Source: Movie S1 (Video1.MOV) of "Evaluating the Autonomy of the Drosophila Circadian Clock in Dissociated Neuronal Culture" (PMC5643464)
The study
The authors dissociate brains of third-instar Drosophila larvae, culture the neurons, and follow fluorescent reporters of the molecular clock in single clock neurons by time-lapse microscopy.

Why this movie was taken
It follows the transcriptional reporter 3x69-VNP, a short-lived, nuclear-targeted yellow fluorescent protein driven by E-box-containing period regulatory sequences, which reports CLK/CYC-dependent transcription. Clock neurons are marked with membrane RFP (1982clk-gal4, UAS-mCD8::RFP); the culture appears to be the untreated wild-type one. Cells were kept at 25°C in constant darkness for 2 days before and then during imaging. Left: reporter (green) and clock-neuron marker (magenta) over what looks like bright field. Middle: the same two colours without it. Right: 3D surface rendering of one clock neuron with a rainbow intensity scale (blue low, red high; 10 µm bar). Confocal stacks (8 sections, 1.7 µm steps) every 3 h for 48 h; 17 frames, hours printed.

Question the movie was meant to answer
How does the level of the transcriptional reporter behave over two days in clock neurons removed from their brain circuit?

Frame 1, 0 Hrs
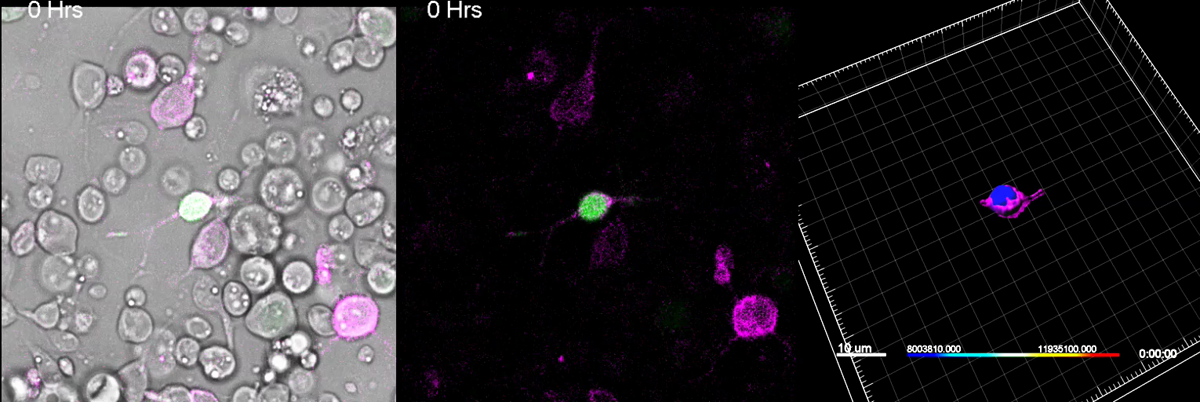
Each clock neuron in this dish carries its own molecular oscillator, now cut off from its normal brain circuit. In the fly, CLK/CYC binds E-boxes and drives period and timeless; PER and TIM accumulate, enter the nucleus and repress CLK/CYC until they are degraded, a loop of about 24 hours. In the intact brain, light and neuropeptides such as PDF help keep these oscillators in step. Because the 3x69-VNP reporter is short-lived, its level should follow recent CLK/CYC activity with some lag. Two days of darkness have already removed light cues, so the next 48 hours test whether rhythmic transcription persists.

At the start, one RFP-marked neuron has clear reporter in its compact, rounded soma and bears thin neurites, so it has survived dissociation and holds or has regrown processes. The rendered neuron's reporter sits at the low end of its intensity scale, suggesting a low point in its range, though one frame cannot give its phase. Other RFP-marked cells, including a large rounded one, show little or no reporter; they may be at a different phase, lack a running clock, or express the reporter weakly. A large unmarked cell has a faint signal, possibly weak reporter expression or autofluorescence.

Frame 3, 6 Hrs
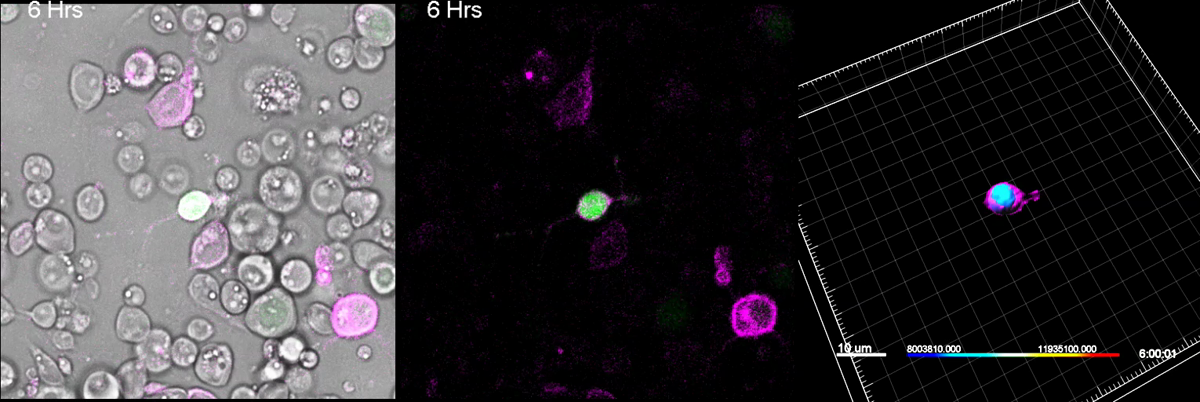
The rendered clock neuron has raised its reporter from the bottom of the scale into its lower-middle part. Most of that gain came in the first 3 hours, with little further change by 6 hours. The scale starts well above zero, so this is a modest rise on an already substantial pool, and the soma looks similarly bright in the raw signal, up by only about 8%. The simplest reading is that CLK/CYC-driven synthesis of VNP outpaced its degradation, as expected when PER/TIM repression eases. Maturation and turnover of the protein delay the signal, so the transcriptional change probably began earlier. A small change in depth or focus could also contribute, and one step does not make a rhythm.

The neuron keeps its rounded soma and fine neurites, which argues against deterioration. Most other RFP-marked neurons still show no clear reporter, but a faintly marked one at the edge of the field has a weak nuclear signal. In the large unmarked cell, the faint signal fills a central, nucleus-like area and is already somewhat stronger than at 0 hours, which favours weak reporter expression over autofluorescence.

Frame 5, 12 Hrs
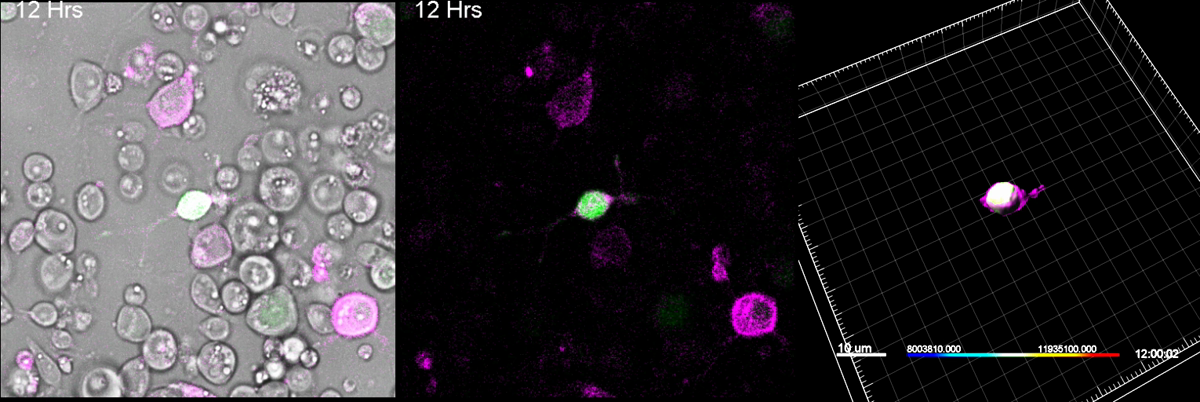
The rendered clock neuron is still building up reporter. It climbs from the lower-middle to the middle of its scale by 9 hours, then gains only slightly more by 12 hours. Synthesis of VNP has therefore exceeded its loss, in steps, over about 12 hours. Because VNP is short-lived, a sustained climb needs continued transcription, so CLK/CYC is probably in its active phase while PER/TIM repression is low. The slowing may mark synthesis and degradation coming into balance, or renewed repression, but only a later fall would show that. The large unmarked cell is rising too: its weak nuclear signal has about doubled since 0 hours, while cell-free background stays flat. The increase is therefore not private to this neuron; both cells may be accumulating VNP, or detection of nuclear signal may be improving.

The neuron's forked neurite is more visible, from growth or a shift in focus. Nearby, a rounded RFP-marked cell and an unmarked cell have become irregular and granular by 9 hours, probably dying, while this neuron remains intact.

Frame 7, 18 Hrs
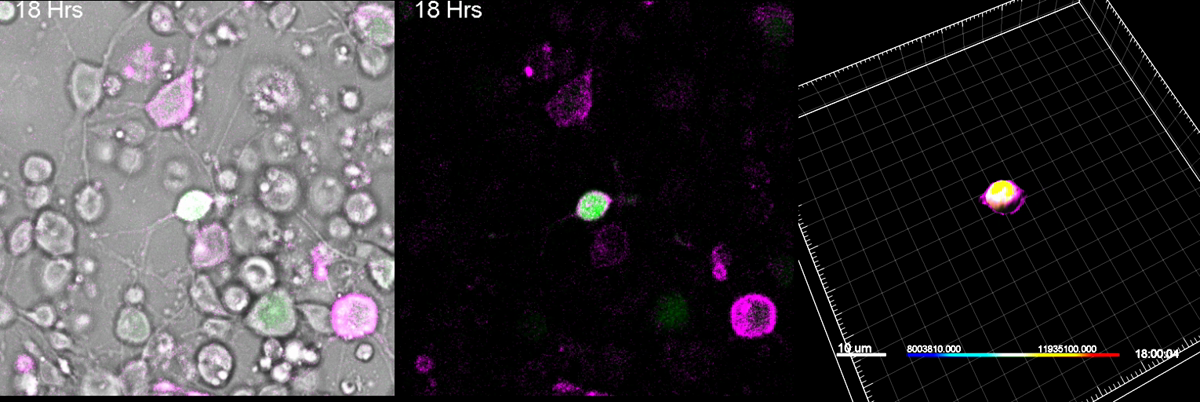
The rendered clock neuron adds another step of reporter, moving from the middle to the upper-middle of its scale by 15 hours, then edging a little higher by 18. VNP synthesis therefore probably still outpaces loss, though by less. Because VNP is short-lived, a high level still needs ongoing CLK/CYC-driven transcription. If this neuron's clock is running, returning PER/TIM repression should next bring a fall, but none is visible yet.

Other cells gain reporter as well. The large unmarked cell brightens by about 1.6-fold over these 6 hours, and a second unmarked cell becomes visible. The angular RFP-marked neuron and the large rounded one both now show weak reporter in their RFP-poor nuclei, so these marked neurons also express it. Part of this needs caution: the focal plane shifted between 12 and 15 hours, bringing many neurites of unmarked cells into view together, too abruptly for growth alone. The large unmarked cell was already rising before that shift, so focus is unlikely to be the whole cause. The neuron's soma and neurites remain intact.

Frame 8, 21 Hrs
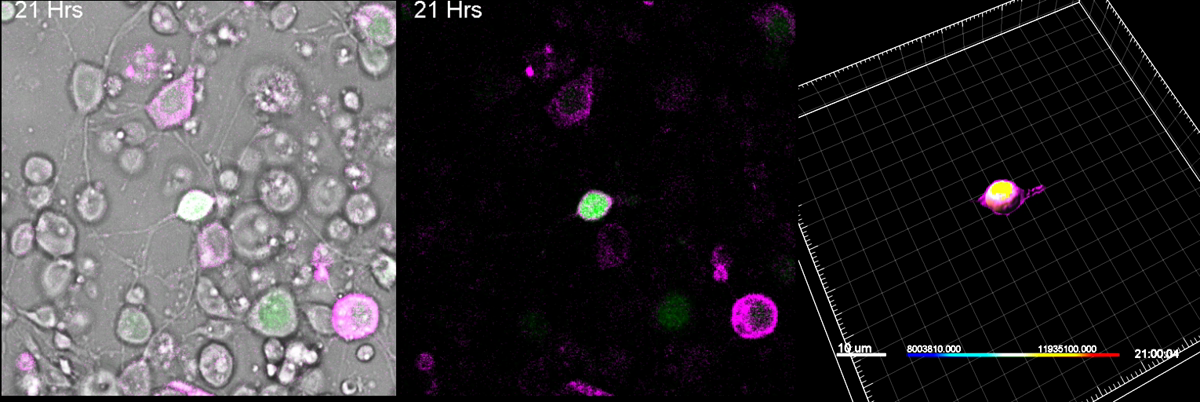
The rendered clock neuron keeps its reporter high: its nucleus stays in the yellow, upper part of the intensity scale, with at most a slight gain since 18 hours. With a short-lived VNP, holding this level means CLK/CYC-driven transcription was still supplying new protein until recently. The expected fall, as PER/TIM repression returns, has not begun. After about 21 hours without a decline, the neuron may be on a long or delayed rising phase, or its reporter may be drifting upward without a cycle; the coming hours should separate these. The soma and forked neurite remain intact, so a failing cell is unlikely.

The angular RFP-marked neuron now shows a clearer RFP-poor centre, probably its nucleus, which keeps the weak reporter it had at 18 hours. The large rounded RFP-marked cell also holds reporter in its nucleus, where the signal is nearly three times that of its RFP-rich cytoplasm; bleed-through from RFP would give the opposite pattern. Marked neurons therefore differ in reporter level rather than in having it or not, and the large unmarked cell continues to brighten slowly.

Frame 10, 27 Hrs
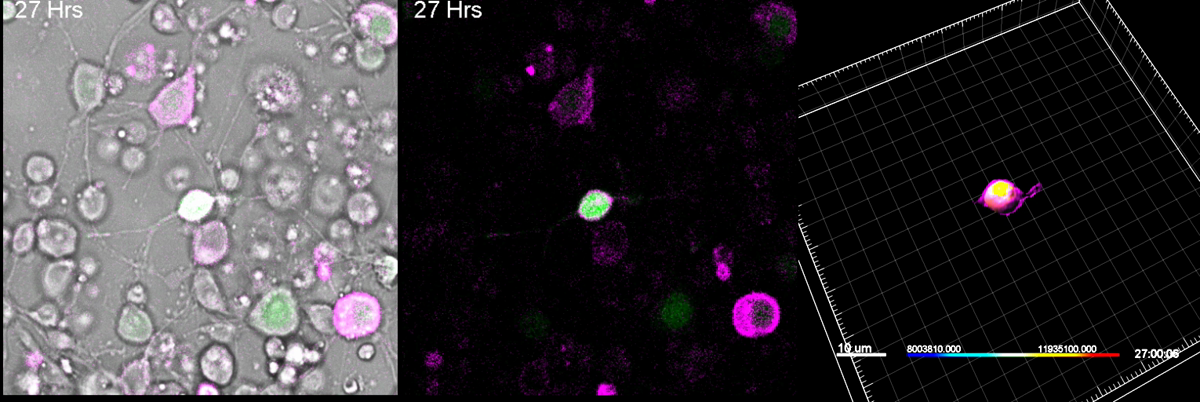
The rendered clock neuron has reached a plateau: its reporter stays in the yellow, upper part of the scale through 24 hours, and the small contraction of the brightest area by 27 hours is too slight to call a decline. With short-lived VNP, this level still requires continuing synthesis, so CLK/CYC-driven transcription has probably not been strongly repressed. More than 24 hours have now passed without a clear trough after the low start, which weakens the case for a normal 24-hour cycle in this neuron, although a slow or delayed cycle remains possible.

The neuron stays intact, and its long neurite stands out more by 27 hours, probably because it lies better in focus. Nearby, a large unmarked cell turns granular by 24 hours and loses its outline by 27, leaving debris, so it has probably lysed. A neighbouring granular cell also loses its sharp border. The plateau therefore persists despite deaths close by. Other neurons still gain reporter: the angular RFP-marked nucleus brightens by more than a third, the large rounded RFP-marked cell's nucleus by about a quarter, and the large unmarked cell slightly less. No cell that stays intact shows a fall that would mark returning repression.

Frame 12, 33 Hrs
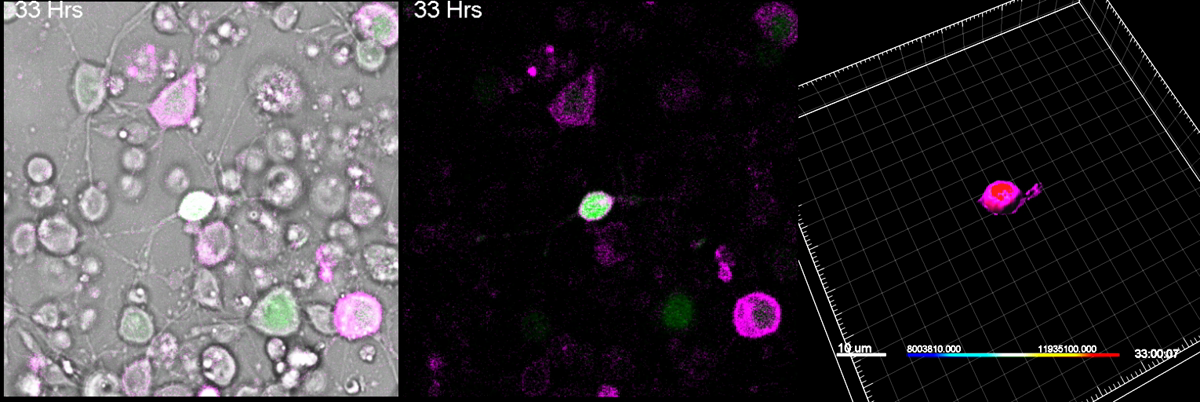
The rendered clock neuron appears to add reporter again: its nucleus stays yellow at 30 hours, slightly fuller than at 27, then reaches the red top of the scale by 33. The step is modest, because the raw signal in the soma barely changes, although the brightest part of that signal is near the display limit and could hide a small gain. New VNP synthesis has probably outpaced its loss slightly. Other cells move the same way: the large unmarked cell gains a few per cent and the angular RFP-marked nucleus a little more. By contrast, an unmarked cell at the edge of the field, weakly reporter-positive early and granular by 24 hours, has lost its signal, so a fall can be seen when it happens.

With no trough in 33 hours, a normal 24-hour cycle now looks unlikely in this cell. PER/TIM repression may be too weak to shut off CLK/CYC, perhaps because circuit input is missing, or VNP may be cleared more slowly than expected; a very slow cycle is still possible.

The neuron keeps a smooth soma and its neurites. The faintly RFP-marked cell touching it becomes irregular and patchy by 33 hours, possibly deteriorating, and an unmarked cell beyond the neurite tips loses its outline between 30 and 33 hours, probably by lysis.

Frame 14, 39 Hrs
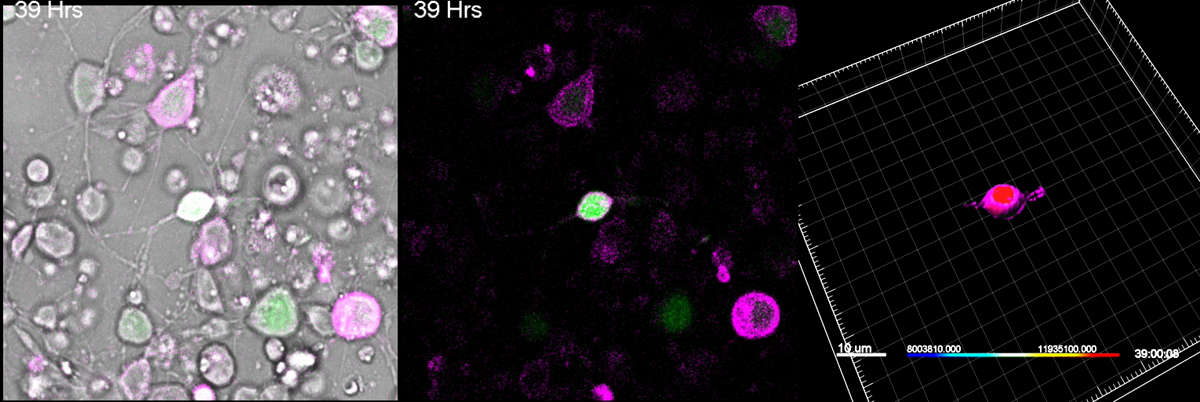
The rendered clock neuron holds its reporter at the top of the scale through 36 and 39 hours, so the rise has carried into a sustained high. Because VNP is short-lived, synthesis must still be replacing what is lost, which means PER/TIM have not visibly shut down CLK/CYC-driven transcription. The nucleus shows a fuller exposed area, but the colour is at its ceiling, so a further small rise would be hidden. The scale's large values suggest a signal summed over the nucleus, so a larger measured nuclear volume could add to the apparent climb. The large unmarked cell is nearly level, while the angular RFP-marked nucleus and a second unmarked cell still brighten by about a third, so accumulation is slowing in some cells and continuing in others. The case for a 24-hour rhythm here weakens further.

Several unmarked cells on one side of the neuron fragment into granules and debris, mostly by 36 hours, probably dying, yet it keeps its soma and neurites. The faintly marked cell touching it persists with a variable outline, so my suggestion that it was deteriorating remains unconfirmed.

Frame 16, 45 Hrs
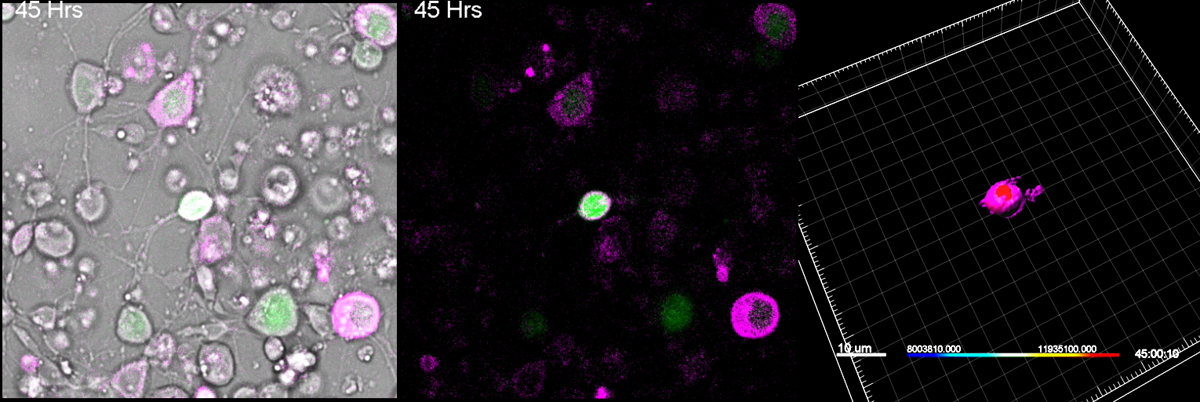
The rendered clock neuron still holds its reporter at the top of the scale at 42 and 45 hours, so no trough has followed the high. With short-lived VNP, CLK/CYC-driven synthesis is probably still matching loss. The exposed nuclear area shrinks in steps, but its colour does not fall and the RFP-marked membrane surface covers more of it, so this is not evidence of returning PER/TIM repression. This cell looks more like a slow rise to a high plateau than a 24-hour cycle.

The neuron's soma keeps nearly the same size and oval shape, so it shows no clear sign of failing. The branch reaching toward a neighbouring cell looks thin and interrupted at 45 hours; it could be retracting locally, but a focus shift or weak RFP detection would look the same. A small rounded unmarked cell nearby disappears between 42 and 45 hours, leaving debris, so it probably lysed, and an elongated unmarked cell has shrunk by 45.

The angular RFP-marked neuron's nuclear signal keeps growing, by about a third over these 6 hours, which favours real reporter accumulation over a passing focus effect. A second unmarked cell brightens similarly.

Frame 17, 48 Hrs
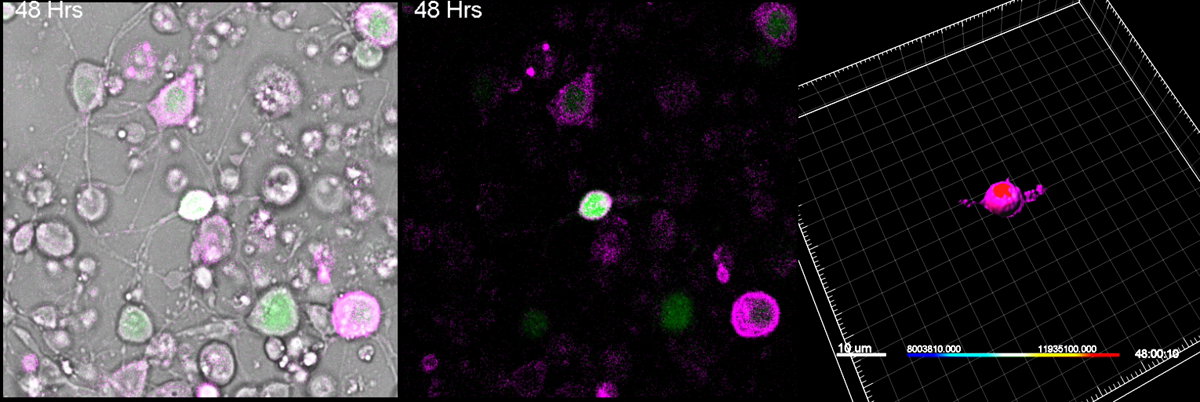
The rendered clock neuron ends the two days with its reporter still at the top of the scale, so no fall has followed the rise. Because VNP is short-lived, CLK/CYC-driven synthesis is probably still replacing what is lost. One low start and a stepwise climb to a sustained high do not make a 24-hour cycle. In a related study, RFP-marked neurons dissociated from the same reporter line also raised 3x69-VNP steadily without detectable rhythms (PMC5278502), so this cell behaves like others in culture. Without circuit input, PER/TIM may no longer repress CLK/CYC strongly enough to turn transcription down, but this movie does not show PER or TIM.

The soma stays compact, and RFP-marked processes are detected on both sides, with the neurite again continuous toward the neighbouring cell. The interruption at 45 hours was therefore probably focus or detection, not degeneration.

Nearby, the elongated unmarked cell that was shrinking has rounded up, so losses or distress continue around the neuron. The angular RFP-marked neuron holds the nuclear reporter it has built up from almost none, and the large rounded one keeps weaker nuclear reporter.

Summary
In a fly clock neuron, CLK/CYC drives period and timeless, and PER/TIM later enter the nucleus and repress CLK/CYC, a loop of about 24 hours. The short-lived VNP should follow CLK/CYC-dependent transcription with a lag. The rendered neuron started at the bottom of its intensity scale (0 h), climbed in steps to the middle by 12 h and the upper part by 18–30 h, then reached the top by 33 h and stayed there to 48 h. If VNP turns over quickly, synthesis kept pace with loss and PER/TIM never visibly shut it down. The scale spans only about a 1.5-fold change, and its ceiling could hide small changes later. The neuron kept its soma and neurites while several neighbours died.

The rise was shared. A large unmarked cell brightened about fivefold on the display, doubling by 12 h, before the focal shift at 12–15 h, and still rising after it. The angular RFP-marked neuron went from almost no nuclear reporter to a clear signal, and the large rounded RFP-marked neuron gained weak nuclear reporter until about 27–33 h. Background stayed flat, and one dying cell lost its signal, so neither the focal shift nor a general gain in detection explains everything.

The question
The movie answers this for a few cells. In the one neuron rendered, the reporter rises from 0 to about 33 h and then stays high through 48 h; other reporter-positive neurons rise too. None that stays intact shows a trough, so there is no sign of a large 24-hour oscillation. The size of the rise in the rendered neuron is less certain, because its raw signal is close to the display limit. Other work agrees: in neurons dissociated from the same reporter line, 3x69-VNP rose steadily without detectable rhythms, whereas about half to three quarters of the clock neurons detected in whole cultured larval brains cycled, with a period near 29 h (PMC5278502). Loss of circuit input is therefore a plausible cause, though dissociation and culture themselves could contribute, and this movie shows neither PER nor TIM.

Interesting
First, transcription and PER protein may come apart in culture. In the companion movie of a PER-TDT neuron, PER climbs to a high at about 12–18 h, falls by about 30 h and does not peak again by 48 h, while VNP here only rises. These are different cells and single examples, so my confidence is low; imaging both reporters in one neuron would test it.

Second, several cells gain reporter together. They could share a culture-driven release of CLK/CYC-dependent transcription, or slow VNP build-up. I am confident of the rise, not its cause. A constitutive nuclear reporter and VNP decay after blocking translation would separate these. PDF raises 3x69-VNP further in such cultures and tetrodotoxin blocks that response (PMC5278502), so transcription there is not at its ceiling; tetrodotoxin alone would show whether spontaneous firing drives the drift.

Third, reporter and RFP levels do not match: the rendered neuron is far brighter in reporter than the strongly RFP-marked rounded cell, and some reporter-positive cells lack RFP. The latter may be clock cells missed by the driver, or show E-box activity outside clock neurons. I am confident of the mismatch. PER and CLK staining, and an E-box-mutant reporter, would test it.

